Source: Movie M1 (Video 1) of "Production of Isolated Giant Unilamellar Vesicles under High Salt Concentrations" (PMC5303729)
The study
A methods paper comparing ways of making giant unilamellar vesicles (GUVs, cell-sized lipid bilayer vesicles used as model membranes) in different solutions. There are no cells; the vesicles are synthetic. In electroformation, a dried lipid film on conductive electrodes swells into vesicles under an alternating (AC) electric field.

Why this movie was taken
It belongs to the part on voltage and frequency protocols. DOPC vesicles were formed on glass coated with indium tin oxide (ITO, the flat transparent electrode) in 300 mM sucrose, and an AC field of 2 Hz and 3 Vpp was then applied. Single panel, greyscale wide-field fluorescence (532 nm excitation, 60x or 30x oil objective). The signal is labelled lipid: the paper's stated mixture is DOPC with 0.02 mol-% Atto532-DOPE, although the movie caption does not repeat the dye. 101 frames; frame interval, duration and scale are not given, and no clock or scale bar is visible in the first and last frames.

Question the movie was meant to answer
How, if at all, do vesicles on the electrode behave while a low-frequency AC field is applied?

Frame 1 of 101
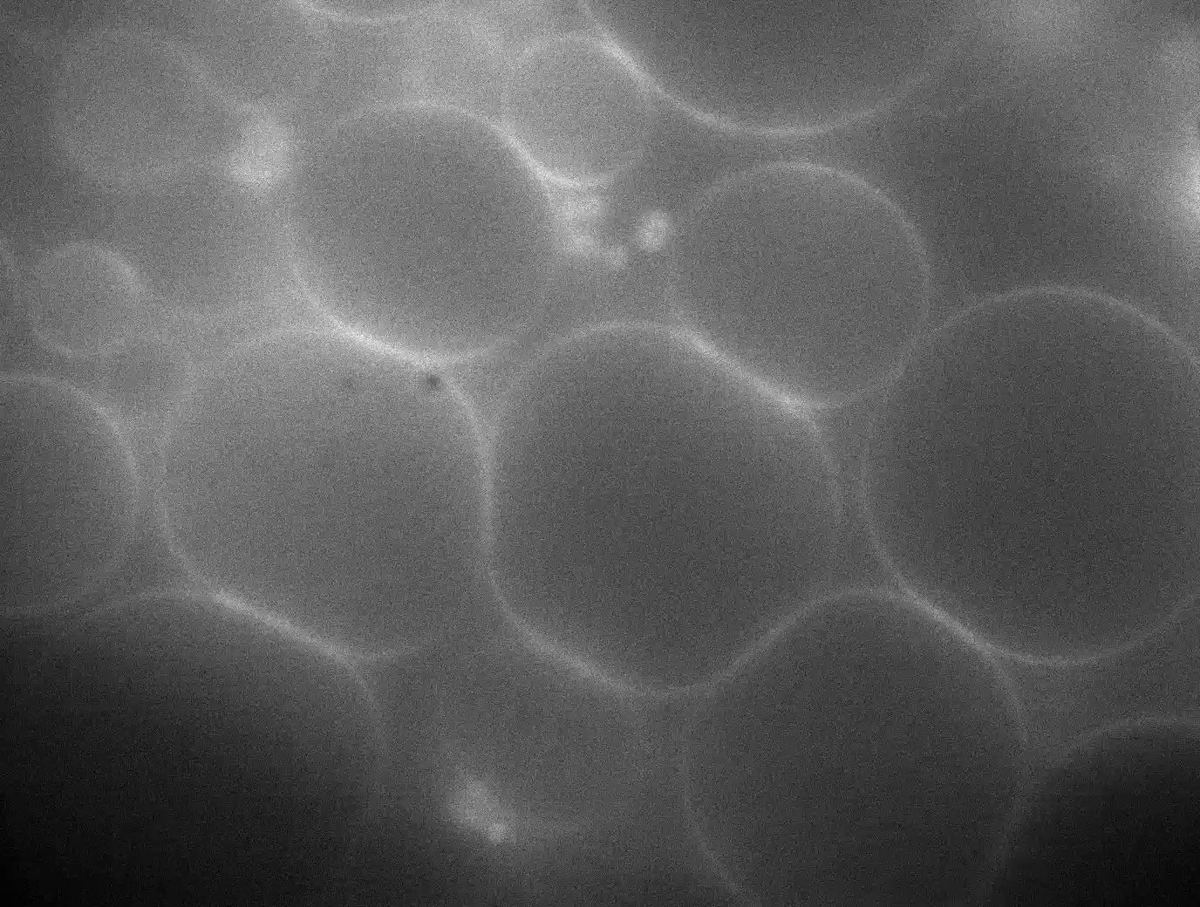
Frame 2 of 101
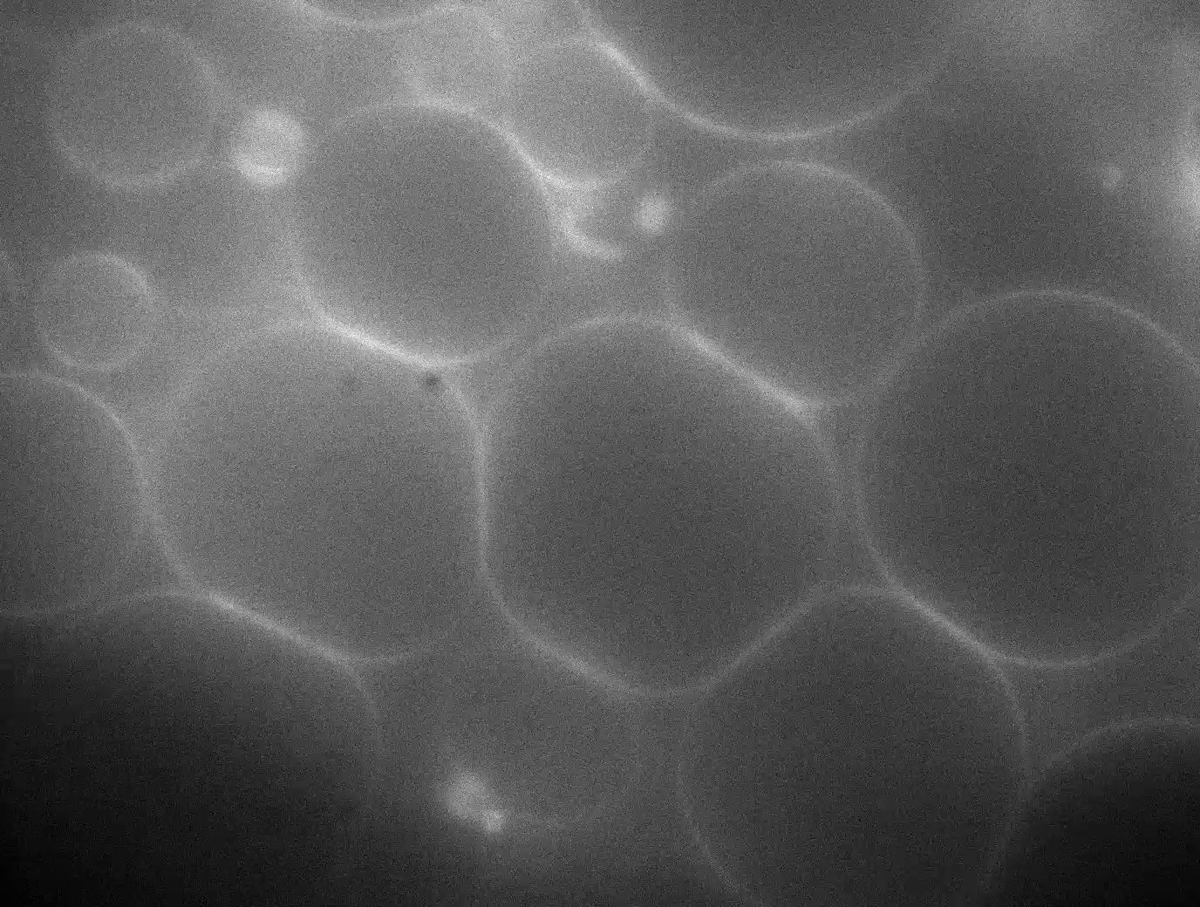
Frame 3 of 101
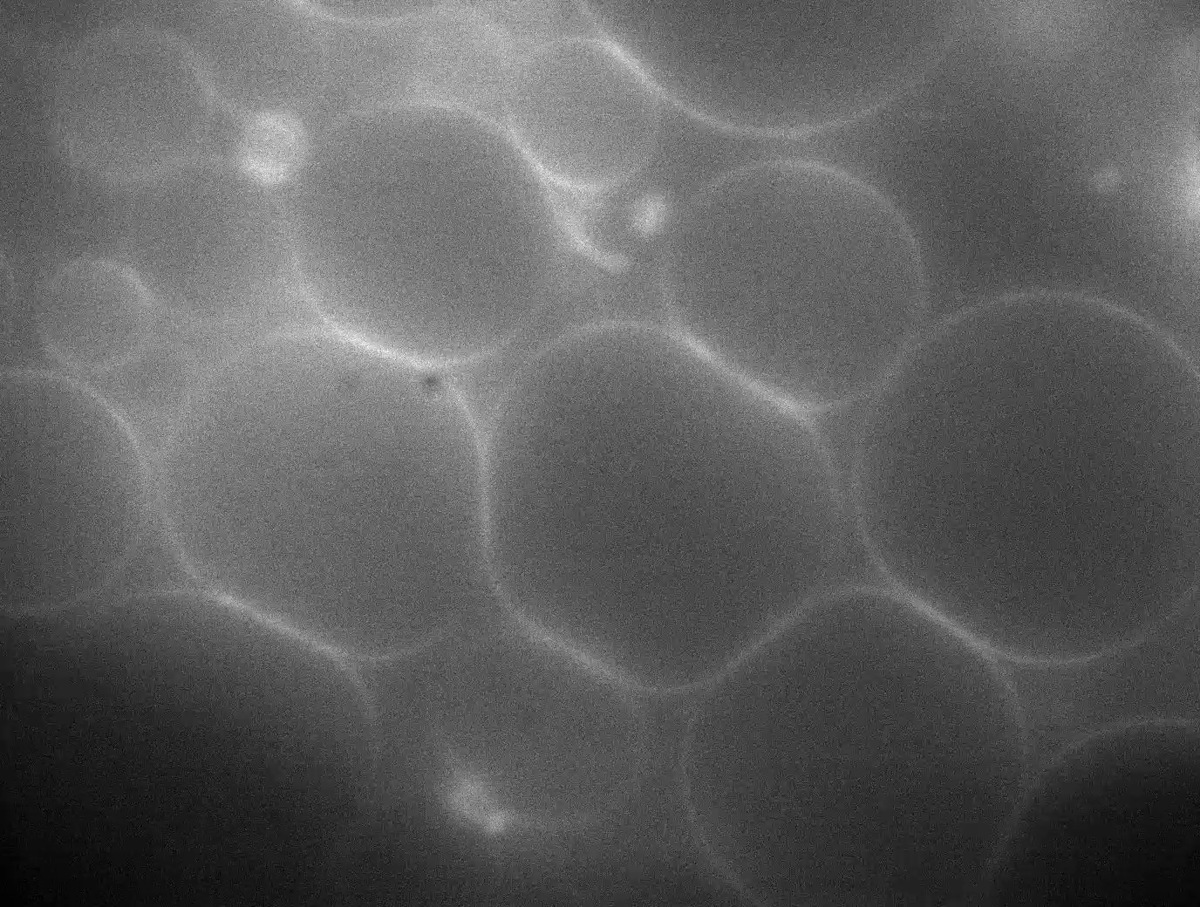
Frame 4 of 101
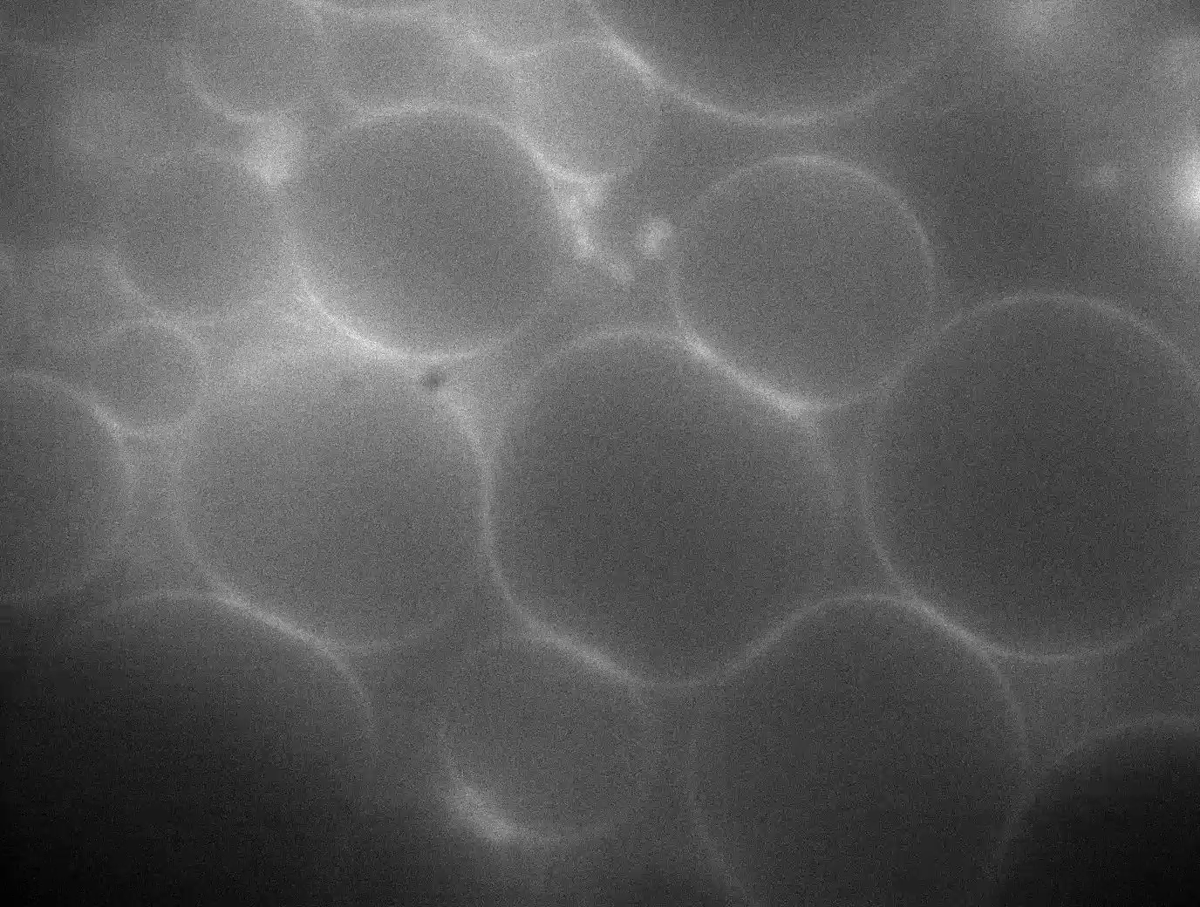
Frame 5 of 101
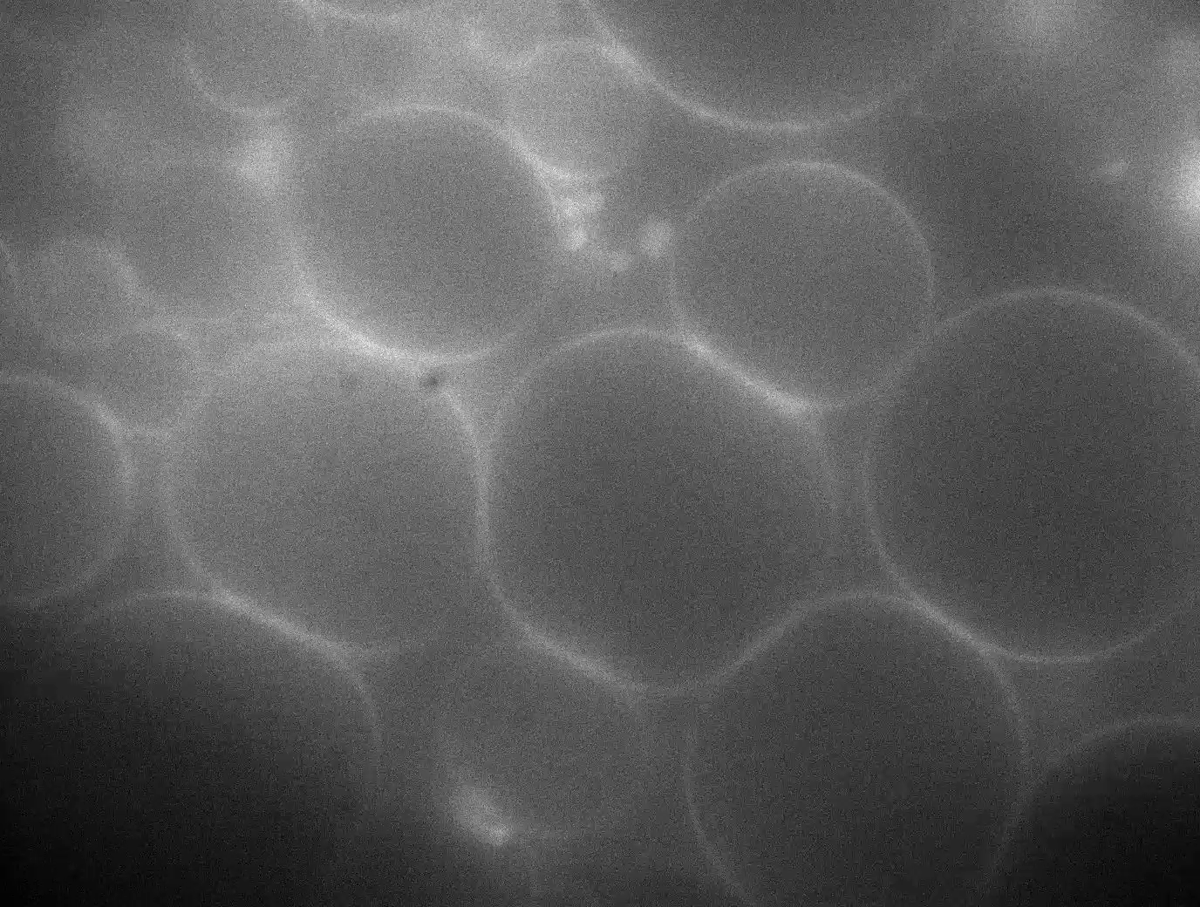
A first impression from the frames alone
Beaded lipid is lastingly reorganised, on top of its reversible cyclic motion. Frames: early on, a smooth hooked strand (frames 2, 3, 29) alternates with a patchy cluster. In frames 32 to 49 separate bright points are seen at one side of the swing (32, 41, 49). In frames 86 to 101 an outward-pointing beaded chain or strand is seen at several points of the swing (86, 91, 95, 98, 101). Frames 1, 37, 55, 73 and 91, at about the same point in the cycle, do not show the same structure. The large vesicles do return. Inference: the alternating drive may rotate, stretch or pearl a tethered tubule irreversibly, or slow flow may lay the chain into the focal plane. It is the clearest lasting change beside intact, unchanging large vesicles.

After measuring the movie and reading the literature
Loose lipid strand reshapes while vesicles only rock
While giant lipid vesicles rock back and forth repeatably in a slow alternating field, one small clump of strands and beads wedged between them gradually changes its appearance; the cause is untested, and loose membrane debris moving in the liquid is the simplest explanation.

The cause of this change cannot be settled here. The needed tests, a field-off recording and a depth stack of the same cluster, do not exist in the paper's two movies. What can be tested is whether the change is real, and for this one cluster it is.

The vesicle field rocks with a period of 4.50 frames, so every ninth frame shows the same point of the swing. At matched phase, the cluster grows less like itself with time in 9 of 9 phase bins, by 0.067 to 0.214. Six other structures, including rims, contacts, fixed beads and a bright blob, drop by more than 0.05 in none. Early and late cluster frames resemble their own period more than each other (0.783, 0.756, against 0.632). Frames after 97 were excluded because about one frame is skipped. Two of the comparison regions also change in time order, but by tiny amounts, as bleaching could give.

The pictures show a bright hook becoming a long dim arc and then a spur at one phase, and a patch becoming points and then a diagonal chain at another. A spot appears near the larger bead around frame 38 and later leaves. The outward chain of frames 86-101 is present, although at the opposite phase it looks like a patch with a spur.

Pearling is poorly supported: the cluster is patchy from the start, and points and smooth strands swap within a cycle. Lipid gain is not seen. My preferred reading is loose debris rearranged by heat and stirred fluid, partly passing through focus. That is inference. A dim bead elsewhere changes in 6 of 9 bins, but another group of specks changes in 0 of 9, so this is not a general behaviour of loose lipid. Small clusters in field-free M2 looked stable over a short stretch of unknown duration, which leans mildly against purely thermal motion. A slow tilt of one fixed body is not excluded.

The source paper uses the movie to show vesicles following the 2 Hz field before detachment; no passage or figure examined describes the strand. Its Figure 7B shows tube-like and beaded lipid at 300 Hz, so such material exists without a 2 Hz drive. Vibration of lipid at 3 Vpp and 2 Hz, and frequent shape change of loose swelling membrane under dc, were already reported. What remains is one measured example, of low interest without a control.

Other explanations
1. Drive-caused lasting stretch or rotation of a tethered tubule. For: change accumulates during the drive in 9 of 9 bins; the arc reaches further by frames 29-74; field-free M2 clusters looked stable. Against: no field-off control; the arc is later replaced by a chain and spur, so no one-way extension. About 0.18.
2. Pearling. For: separate points in 32-58, chain at 85-98. Against: already patchy at frames 1 and 5; beads and smooth strand alternate within one cycle. About 0.04.
3. One fixed structure slowly tilting. Against, but not excluded without depth: an extra spot appears and leaves. Global focus drift is disfavoured by steady rims, lower beads and blob (0 of 9 bins each). About 0.07.
4. Phase slip, bleaching or skipped-frame artefact. Against: nine-frame matching before the skip and steady neighbours. About 0.01.

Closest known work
Nearest: PMC4021930, opened at passages. Egg PC on ITO-PET at 3.0 Vpp, 2 Hz swells and vibrates in step with the voltage; in the first 5 min of static dc the swelling lipid is an unstable fluctuating structure with frequent morphological transformation. Same: voltage, frequency, ITO, driven rocking, loose membrane changing shape. Differs: egg PC, whole swelling layer, transformations reported for dc. Left as new: only a phase-matched measurement of one small cluster in DOPC under AC.
PMC4956757, opened at passages: tubules tethered to GUVs fluctuate in three dimensions through the focus; differs: inside GUVs, no field.
PMC6081385, opened at passages: most electroformed pure DOPC GUVs lack protrusions, the rest have no preferred direction; differs: no drive followed in time.
Searches 16-18, 21-24, 27, 28 returned no report of such a strand under low-frequency AC. Politano 2010 and Micheletto 2016, cited by the source, were not opened.

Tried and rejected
Noise-uncorrected phase shares suggested that both loose specks behave like the cluster; the per-phase test supports this for the dim bead (6 of 9) and not for the lower-right specks (0 of 9), so the claim was narrowed. Peak tracking of the dim bead and blob jumped between features and was not used. The dust control was unusable (correlation about 0.26). Local-maximum bead counts also picked up rims and noise. Automatic arc tracing was too noisy for a length; arc reach is by eye. No conversion to micrometres or seconds: scale and interval are not given.

